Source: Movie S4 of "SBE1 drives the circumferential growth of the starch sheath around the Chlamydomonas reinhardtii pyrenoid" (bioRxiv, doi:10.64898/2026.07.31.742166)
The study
The pyrenoid is a CO2-fixing organelle in the chloroplast. Its Rubisco-rich matrix can be surrounded by a sheath of starch. The authors use live confocal microscopy to follow starch in individual cells and ask how the sheath is built.

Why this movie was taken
To watch starch with less of it present at the start. Otherwise wild-type cells express STA2-Venus (green), a granule-bound starch synthase used as a starch marker. Chlorophyll is not mentioned in the legend. Cells grew in minimal medium at air CO2 (0.04%) in 12 h light/12 h dark for at least 7 days, then had 8 h light and 16 h dark, intended to lower starch. Imaging began at the end of that night, on agarose pads under constant light, every 15 min. The printed clock runs from 0 to 240 min. Single panel with several cells; scale bar 10 µm. The legend does not say whether frames are projections or single slices.

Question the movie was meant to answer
After the lights come on, how do the amount, position and shape of the starch signal change in each cell, if at all?

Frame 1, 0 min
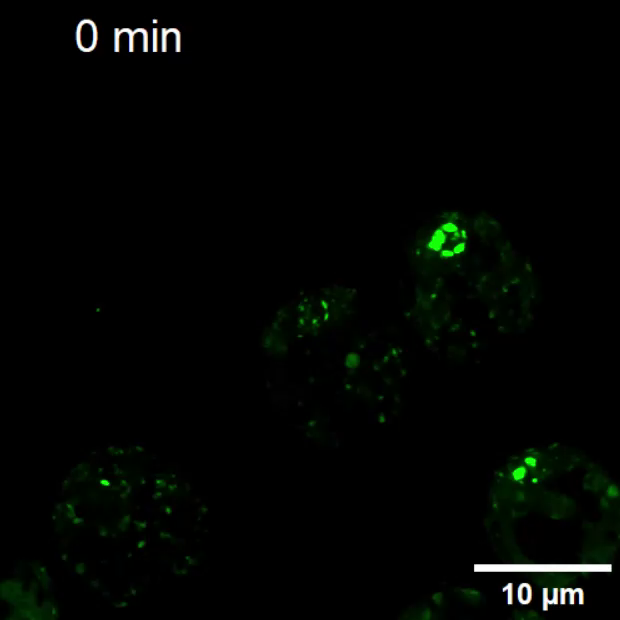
Each Chlamydomonas cell has one cup-shaped chloroplast, with a pyrenoid at its base where Rubisco is condensed into a matrix. At air-level CO2, the carbon-concentrating mechanism delivers CO2 into that matrix, and the surrounding starch plates are thought, from other work, to slow its leakage. In light, fixed carbon is converted to ADP-glucose and polymerised into starch; in darkness, starch is broken down to feed metabolism. STA2 makes amylose within granules, so STA2-Venus marks where starch is, though its brightness is not a direct measure of starch mass. The long night was meant to drain these stores, so the experiment asks where starch returns once photosynthesis resumes.

The cells start from unequal states. The uppermost cell still has a sheath: separate bright plates enclose a dark, unlabelled space, presumably the matrix, in a ring roughly 2.5–3 µm across. Its neighbour has only small, weak puncta loosely clustered at one end, perhaps a depleted sheath, plus a dimmer round body of uncertain identity. The lower-right cell has a few bright granules at one side, while the lower-left cell has scattered specks and no recognisable ring. These specks could be small stromal granules or STA2-Venus not bound to starch, and a pyrenoid outside the imaged plane could be missed.

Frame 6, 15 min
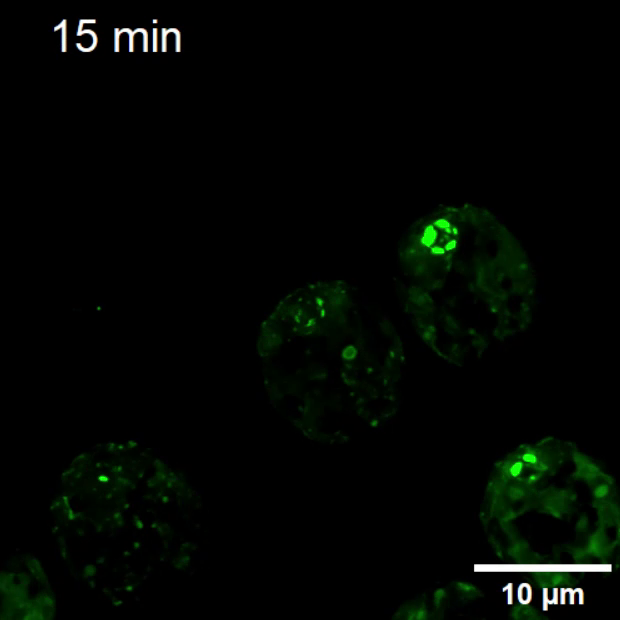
The cells have not visibly rebuilt their sheaths after 15 min of light. The uppermost cell keeps the same plates around its presumed matrix with no clear thickening, and its neighbour still has only weak puncta at the pyrenoid-like end. Newly fixed carbon may not yet have added enough starch to resolve.

The clearest change is outside the plates: diffuse STA2-Venus rises through the chloroplast of all four cells, from about 1.3-fold in the lower-left cell to more than twofold in the lower-right, and fewer separate specks stand out in the uppermost one. Some STA2-Venus may have left small granules for the stroma, or light-driven stromal alkalinisation may have brightened Venus slightly. A focus shift could also contribute, since cell outlines are fuller too, although the neighbour's round body is about as bright as before.

In the lower-right cell, the two large granules and fainter material now border a small dark space, perhaps part of a pyrenoid. The neighbour's round body now has a rim and darker centre, making a solid starch granule less likely.

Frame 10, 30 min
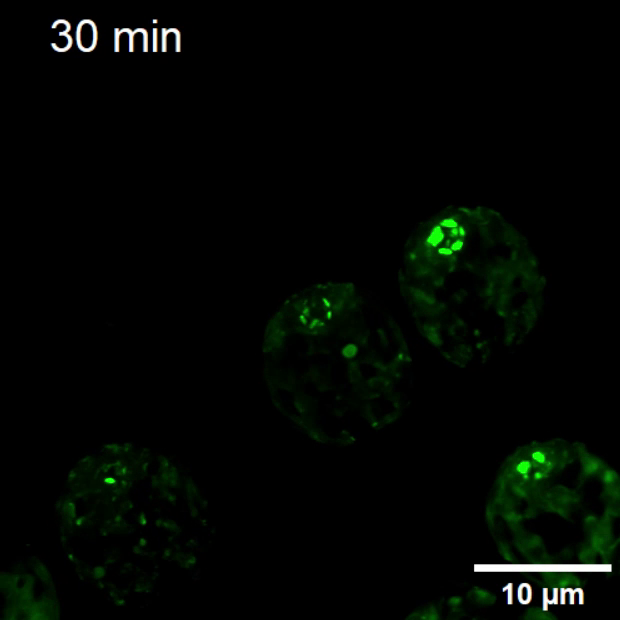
The neighbour of the uppermost cell is probably extending its sheath from granules that survived the night. Two puncta on one side of the pyrenoid and one on its inner edge, present since the lights came on, have become slightly elongated pieces in the same places, and weaker pieces now sit opposite them around a dark space about 2 µm across, presumably the matrix. Starch added along the matrix edge as ADP-glucose becomes available would produce this pattern, as would more STA2-Venus binding to the same remnants. The weaker pieces could be new sites. A shift of the optical plane toward the middle of the pyrenoid could also reveal a ring that already existed; the round body has lost its dark centre, so its rim at 15 min no longer argues strongly against a solid granule.

The lower-left cell now shows faint puncta clustered beside its one bright granule, perhaps the edge of a pyrenoid. Diffuse stromal signal is little changed, so no transfer of starch or STA2 to the pyrenoid can be traced. The uppermost cell's established plates have not clearly thickened.

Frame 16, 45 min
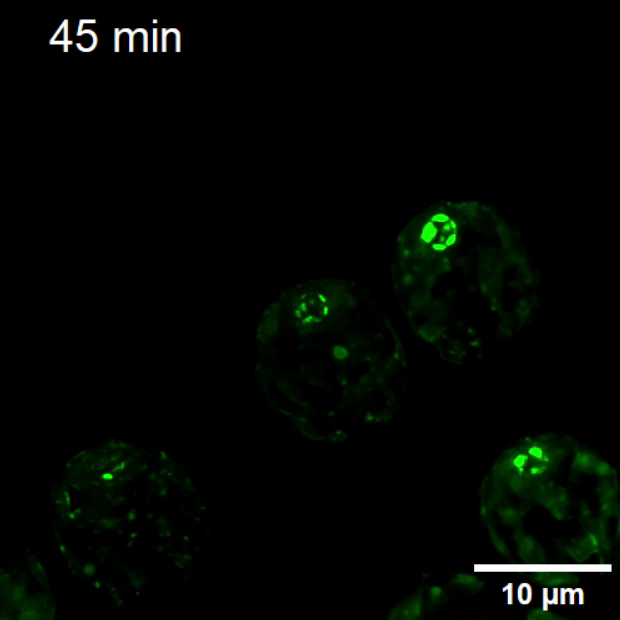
The pyrenoid sheaths now seem to be filling in by growth of starch pieces already in place. In the neighbour of the uppermost cell, the ring has persisted at about the same diameter, its pieces are somewhat brighter and the weaker side is better populated, so a passing focus change is a less likely explanation for its appearance at 30 min. In the uppermost cell, the plates look slightly longer along the matrix edge and the gaps between them are a little narrower. This would fit ADP-glucose being added mainly at plate edges, with the matrix surface guiding their spread, though extra STA2-Venus binding or a small tilt could look similar.

The lower-right cell's weaker granules now outline more of the dark space beside its two large ones. In the lower-left cell, puncta have given way to short streaks near the bright granule, but no closed ring is visible. The stroma, which had brightened in the first minutes of light, is now dimmer by roughly 15–25% in all four cells while their pyrenoid signal holds or rises. STA2-Venus may be shifting onto the plates, but the neighbour's round body dims by a similar amount, so bleaching or focus could also contribute.

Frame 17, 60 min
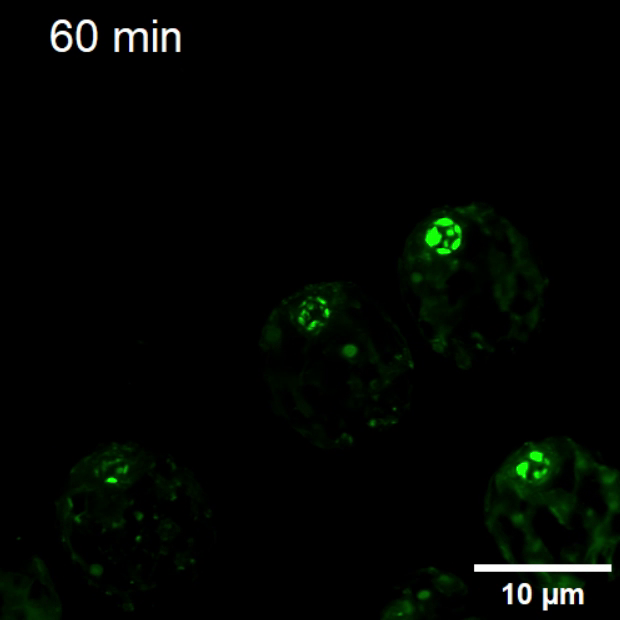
All four pyrenoids in view now carry several separate starch pieces, so the sheath is probably being assembled as a mosaic. In the lower-left cell, the streaks and bright granule now partly encircle a dark space about 2 µm across, its first recognisable pyrenoid outline, though a slight focus change could have helped reveal it. The neighbour's ring has gained brighter, longer pieces at nearly constant diameter, and the lower-right cell's small granules have strengthened opposite its two large ones.

In the uppermost cell, the plates are slightly fuller, and two pieces that appear inside the ring are brighter. These are probably plates on the matrix's upper or lower face rather than starch within it. Dark gaps persist between plates; in other work, thylakoid tubules enter the matrix through such gaps, but none are labelled here.

The smooth round bodies, now clear in three cells, stay away from the pyrenoid and do not become plate-like, so they may not be ordinary starch granules.

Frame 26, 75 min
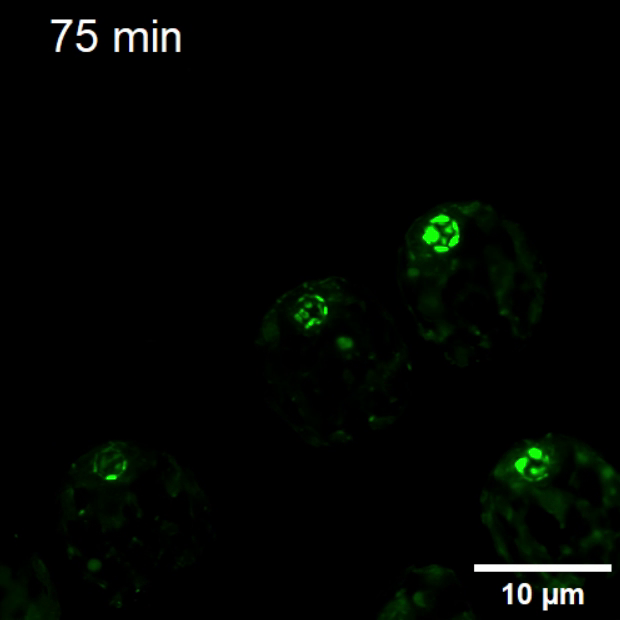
New starch is probably spreading as thin plates over the bare matrix surface, next to thicker pieces already there. The lower-right cell shows this best: a thin curved strip now follows the matrix edge opposite the two large granules, which stay in place as landmarks, and the nearer small granule sits inside that strip, perhaps on the matrix's upper or lower face. In the lower-left cell, broken streaks have become fine arcs that outline much of a ring about 2.4 µm across, with its one bright granule still at the edge. The far side of that outline has moved outward with little gain in signal, so a plane closer to the pyrenoid's middle probably explains part of this change. The neighbour's ring pieces look longer and smoother at about the same diameter. Extension along the surface before thickening would explain the shapes in all three cells.

The uppermost cell's plates barely change, so the visible gain is mainly where the sheath was sparse. The lower-left cell has fewer stromal specks, which fits STA2-Venus or carbon moving to the sheath, but focus or bleaching could also remove them.

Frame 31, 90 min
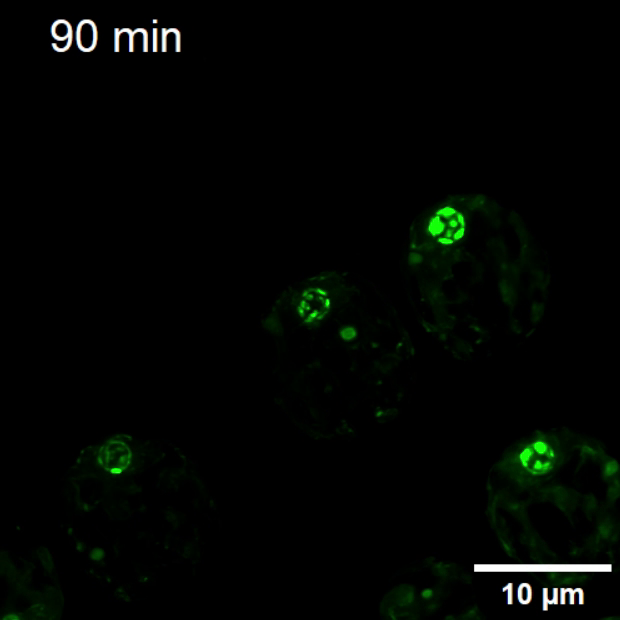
The sheaths of the two lower cells are closing around their pyrenoids, probably because thin starch plates are extending until they meet. In the lower-left cell, the fine arcs now form an almost continuous ring about 2.3 µm across, with fainter arcs inside it that may be plates on the matrix's upper or lower face. In the lower-right cell, the thin strip now links the granules into a nearly complete ring. The older granules persist without obvious shrinkage, so they are probably not being used up to supply the new plates; fresh ADP-glucose is the likelier source. The lower-left ring looks smoother than the mosaic I described at 60 min, so any joints there may be below resolution, or STA2-Venus may coat the surface ahead of substantial starch.

The neighbour's pieces are joining into longer arcs but keep dark gaps, and the uppermost cell's plates look only slightly fuller. Its inner piece is now rounder, which a small tilt could explain.

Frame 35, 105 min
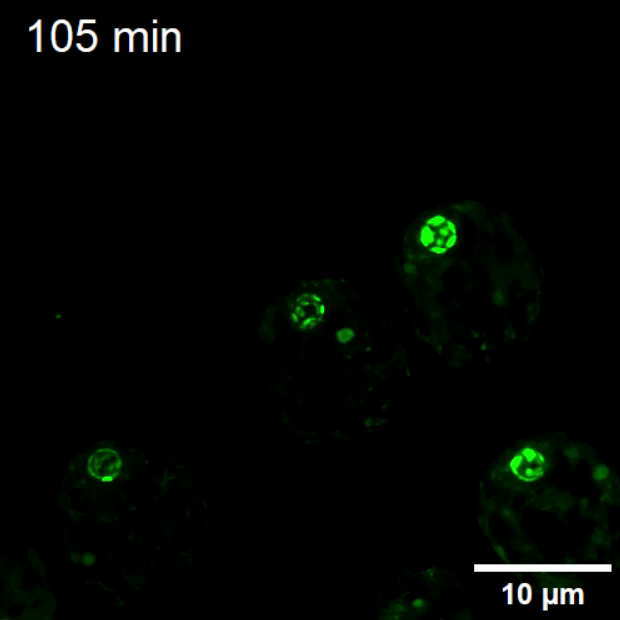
The pyrenoid sheaths now seem to be gaining material along outlines that are already set. In the lower-right cell, the thin strip has become a thicker, brighter arc that runs into the two large granules, while the smaller inner granule persists. The lower-left ring is slightly brighter and more even at nearly the same diameter, about 2.5 µm. Starch added to plates first laid down as a thin layer would explain both, though more STA2-Venus binding could brighten them without much new starch.

The better-stocked uppermost sheath stays divided: its plates are a little fuller but still separated by dark seams. The neighbour's pieces are broader, also with clear gaps. Abutting plates therefore do not readily fuse, perhaps because tubules or other material keep the gaps open.

Stromal signal has faded further in all four cells while their sheaths have not. The neighbour's round body also keeps its brightness, so uniform bleaching alone is unlikely; STA2-Venus moving to the sheath, or loss of stromal granules, remains possible.

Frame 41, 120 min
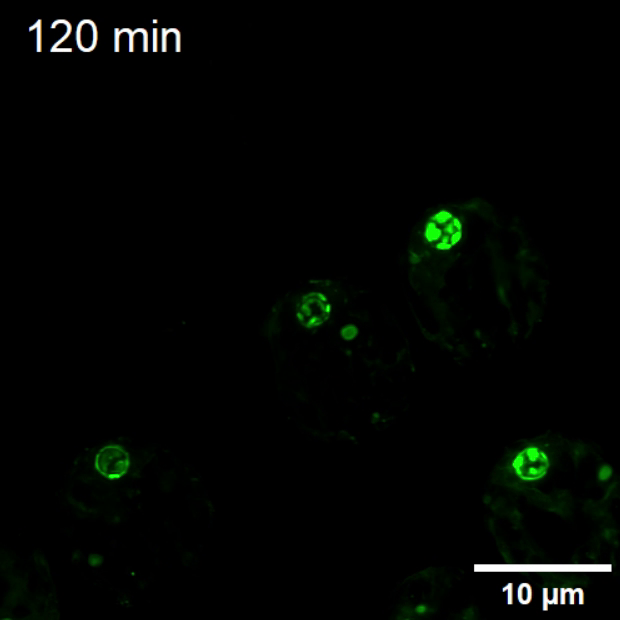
The neighbour of the uppermost cell is probably extending starch plates over its pyrenoid: short pieces on the upper side have merged into longer, smoother arcs, while the ring is about 2.4–2.5 µm across. Its summed signal does not rise, so this is wider coverage rather than a clear gain in starch. A second arc now runs just inside the outer one, with a dark line between. It could be a plate on the matrix's curved upper or lower face, or a second layer, and a small tilt could also bring it into view.

In the lower-left cell, the inner arcs have given way to a fainter, more even signal within the thin rim. A thin starch plate seen face-on would explain this, but so would STA2-Venus inside the matrix or a focus change.

The lower-right cell's rim is more continuous, but its large granules remain distinct, so new growth has not evened out the sheath. The uppermost cell's plates look slightly broader, yet the seams between them persist and are not clearly narrower, supporting the view that abutting plates do not readily fuse.

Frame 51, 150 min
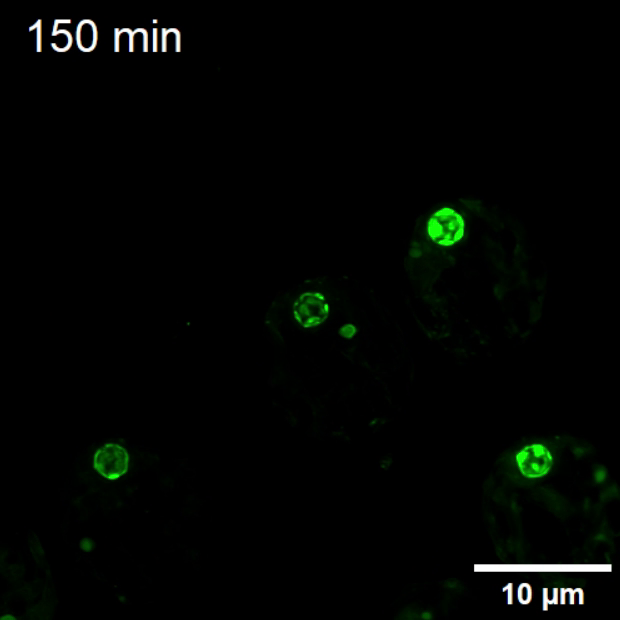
The pyrenoid sheaths are closing by sideways growth of their starch plates, now even in the best-stocked cell. In the uppermost cell, the rim plates have widened until three of the five seams that have separated them since the start are barely detectable and the other two are weak, leaving a nearly continuous ring around dark spaces while its outer diameter stays near 2.7 µm. The plates keep their order and positions, so they appear to meet rather than to be replaced by a new layer. Saturated STA2-Venus signal and a small tilt could both hide seams, so loss of contrast does not show fusion.

The lower-right cell's rim is thicker and slightly angular, and its large granules blend into it, as if curved plates now meet edge to edge. The lower-left rim is brighter and more even, with faint signal persisting inside it. The neighbour lags: its arcs are longer but still uneven, and its inner arc has become a broad faint patch, probably a plate seen partly face-on.

The neighbour's round body again shows a rim and paler centre, so a hollow or surface-labelled structure is more likely than I allowed at 30 min.

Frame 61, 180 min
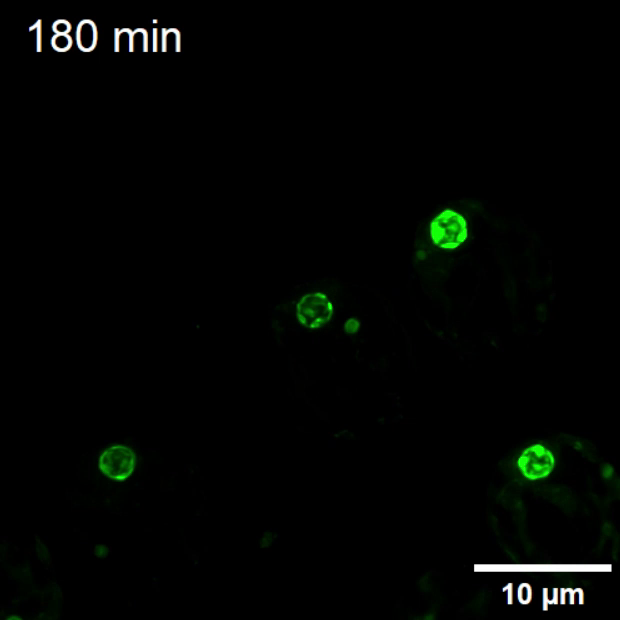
The pyrenoid sheaths are now maturing slowly, gaining coverage within outlines already set. The neighbour of the uppermost cell is still catching up: its arcs, especially along the upper side, join into a longer rim, though small gaps and brighter pieces remain. Plates extending edge to edge would explain this. The lower-left cell's rim is smoother and slightly thicker, but its total signal is no higher than at 150 min, so deposition there may be levelling off.

The uppermost cell's sheath has a more angular outline, as if broad plates abut as facets. Its individual plates can still be told apart, so contact is better supported than fusion. The lower-right cell's large granules still bulge from its rim, so early differences in thickness persist.

The four rings are now about 2.55–2.75 µm across, each roughly 0.2–0.25 µm wider than when it was first clearly outlined. Starch added to outer faces, slight matrix growth or a plane nearer the pyrenoid's middle could each contribute. The neighbour's round body has lost its pale centre again, which a plane off its middle could also cause, so a hollow body remains possible but unproven.

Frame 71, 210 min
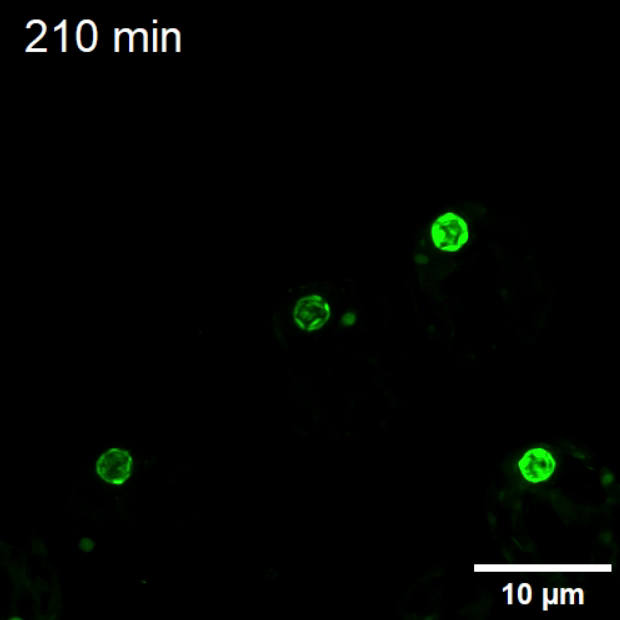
The lower-right pyrenoid's sheath is probably still thickening where plates already cover the matrix, with little outward expansion. Its rim broadens inward, the clearly dark part of its interior falls from about a quarter to under a tenth, and its large granules blend further into their surroundings while the outer diameter stays near 2.6 µm. Plates spreading across the upper or lower face could add to this inward filling, and saturated STA2-Venus signal now hides any thickness differences within the rim.

The neighbour's rim looked more broken midway, then returned with longer arcs, so part of its apparent closure depends on focus or tilt. Straight pieces now lie just inside its lower rim, perhaps overlapping plates or the labelled inner faces of lens-shaped ones. The lower-left ring remains faceted, with a slightly flattened outline already visible half an hour ago, as expected if plates meet at angles. The uppermost sheath changes little.

The round bodies in the neighbour and lower-left cell shift by roughly 0.6 and 1 µm relative to their pyrenoids, so they are not fixed to the sheath.

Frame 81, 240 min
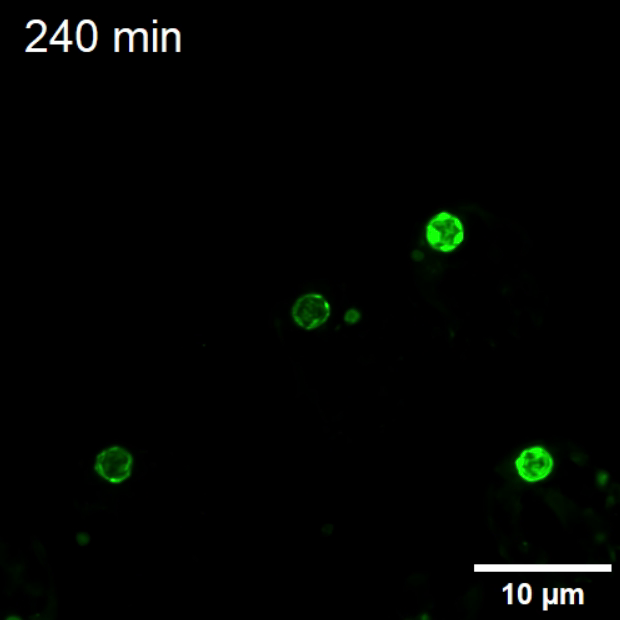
The sheaths are now changing little in coverage, and probably remain mosaics of abutting plates. In the uppermost cell, five thick blocks bulge inward from a continuous rim, leaving a star-shaped darker interior. They lie where its five plates lay when the lights came on, so this sheath grew by enlarging plates it already had. Plates that are thickest in the middle and taper where they meet would give this shape, so starch may have been added to their faces as well as their edges. Their sharper separation could also come from a slightly different optical plane.

The neighbour's rim is rounder and almost closed, but thinner and dimmer, and the straight inner pieces have faded, so they were probably a plane or tilt effect. The lower-right cell's interior has rearranged without filling further, so its inward thickening has paused. Signal slips a little in all four sheaths at the end, which fits bleaching or focus better than starch loss.

Over four hours of light, scattered pieces became near-complete sheaths while the rings widened by only about 0.2–0.3 µm. The round bodies never joined them. Local growth on the matrix surface fits best; STA2-Venus brightness alone cannot show how much starch was made.

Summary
In light, the Chlamydomonas chloroplast turns fixed carbon into ADP-glucose and then starch, and plates of that starch surround the Rubisco matrix. STA2-Venus marks these plates. At 0 min the cells differed: the uppermost kept five main separate plates, the lower-right had a few granules, and the other two showed mainly weak puncta. From 30 to 60 min, separate pieces outlined each pyrenoid, several of them at the sites of granules present from the start. From 75 to 105 min, thin arcs spread between older granules, nearly closing the two lower sheaths by 90 min. By 150 min most seams in the uppermost sheath were faint, while the neighbour closed more slowly, until about 240 min. Signal gain had largely levelled off by 150–180 min, except in the lower-right cell, which filled inward until about 210 min. Signal elsewhere in the chloroplast first rose in all four cells by 15 min, then faded from 45 min onward. All four rings widened slightly, from roughly 2.3–2.5 µm when first clearly outlined to 2.65–2.75 µm. Growth of persisting and additional plates along the matrix surface, with later thickening, fits best. Focus, tilt and STA2-Venus binding without new starch remain partial alternatives.

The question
Partly answered. STA2-Venus signal at the pyrenoid increased in all four cells, most clearly where it began sparse; saturation hides part of any gain in the uppermost and lower-right sheaths. Its position shifted from dispersed specks and diffuse stromal signal at 0–45 min to mainly the pyrenoid by 150–240 min, apart from the round bodies and some remaining stroma in the lower-right cell. Its shape changed from puncta and separate plates (0, 45 min) to arcs and thin rings (90 min), then near-complete, faceted sheaths (150, 240 min). The uppermost cell's five plates kept their order and positions throughout. The movie does not measure starch mass, show whether stromal material moved to the sheath, or establish whether plates fuse. The long night did not fully clear starch, and surviving granules became part of the later sheath; the thin arcs that appeared between them could be new plates or extensions.

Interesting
1. After a brief early rise, the chloroplast lost stromal STA2-Venus as its sheath gained it. Sheath starch may capture the enzyme, or stromal granules may be degraded. The neighbour's round body did not fade with the stroma, so uniform bleaching is an unlikely sole cause, but transfer is a guess. Photoconverting stromal STA2 and tracking it, alongside a no-light control, would test this.

2. The lower-left pyrenoid gained a thin, almost even ring by 90 min apart from one persistent bright granule, whereas the lower-right kept thick granules joined by thin arcs. Leftover starch may set local thickness, or STA2 may coat the matrix before much starch forms. I am moderately sure of the pattern, less of its cause. Correlative electron microscopy at 60–105 min, after different night lengths, would separate these.

3. Round labelled bodies, about 1 µm across, persisted and never joined the sheath. In two cells they ended 1–2 µm nearer the pyrenoid, which cell rotation could explain. The neighbour's body repeatedly showed a rim and paler centre, so it may be surface-labelled. They could be STA2-Venus aggregates, unusual starch or autofluorescent bodies. I am confident they persist but unsure what they are. Imaging untagged and starchless cells, plus electron microscopy, would identify them.

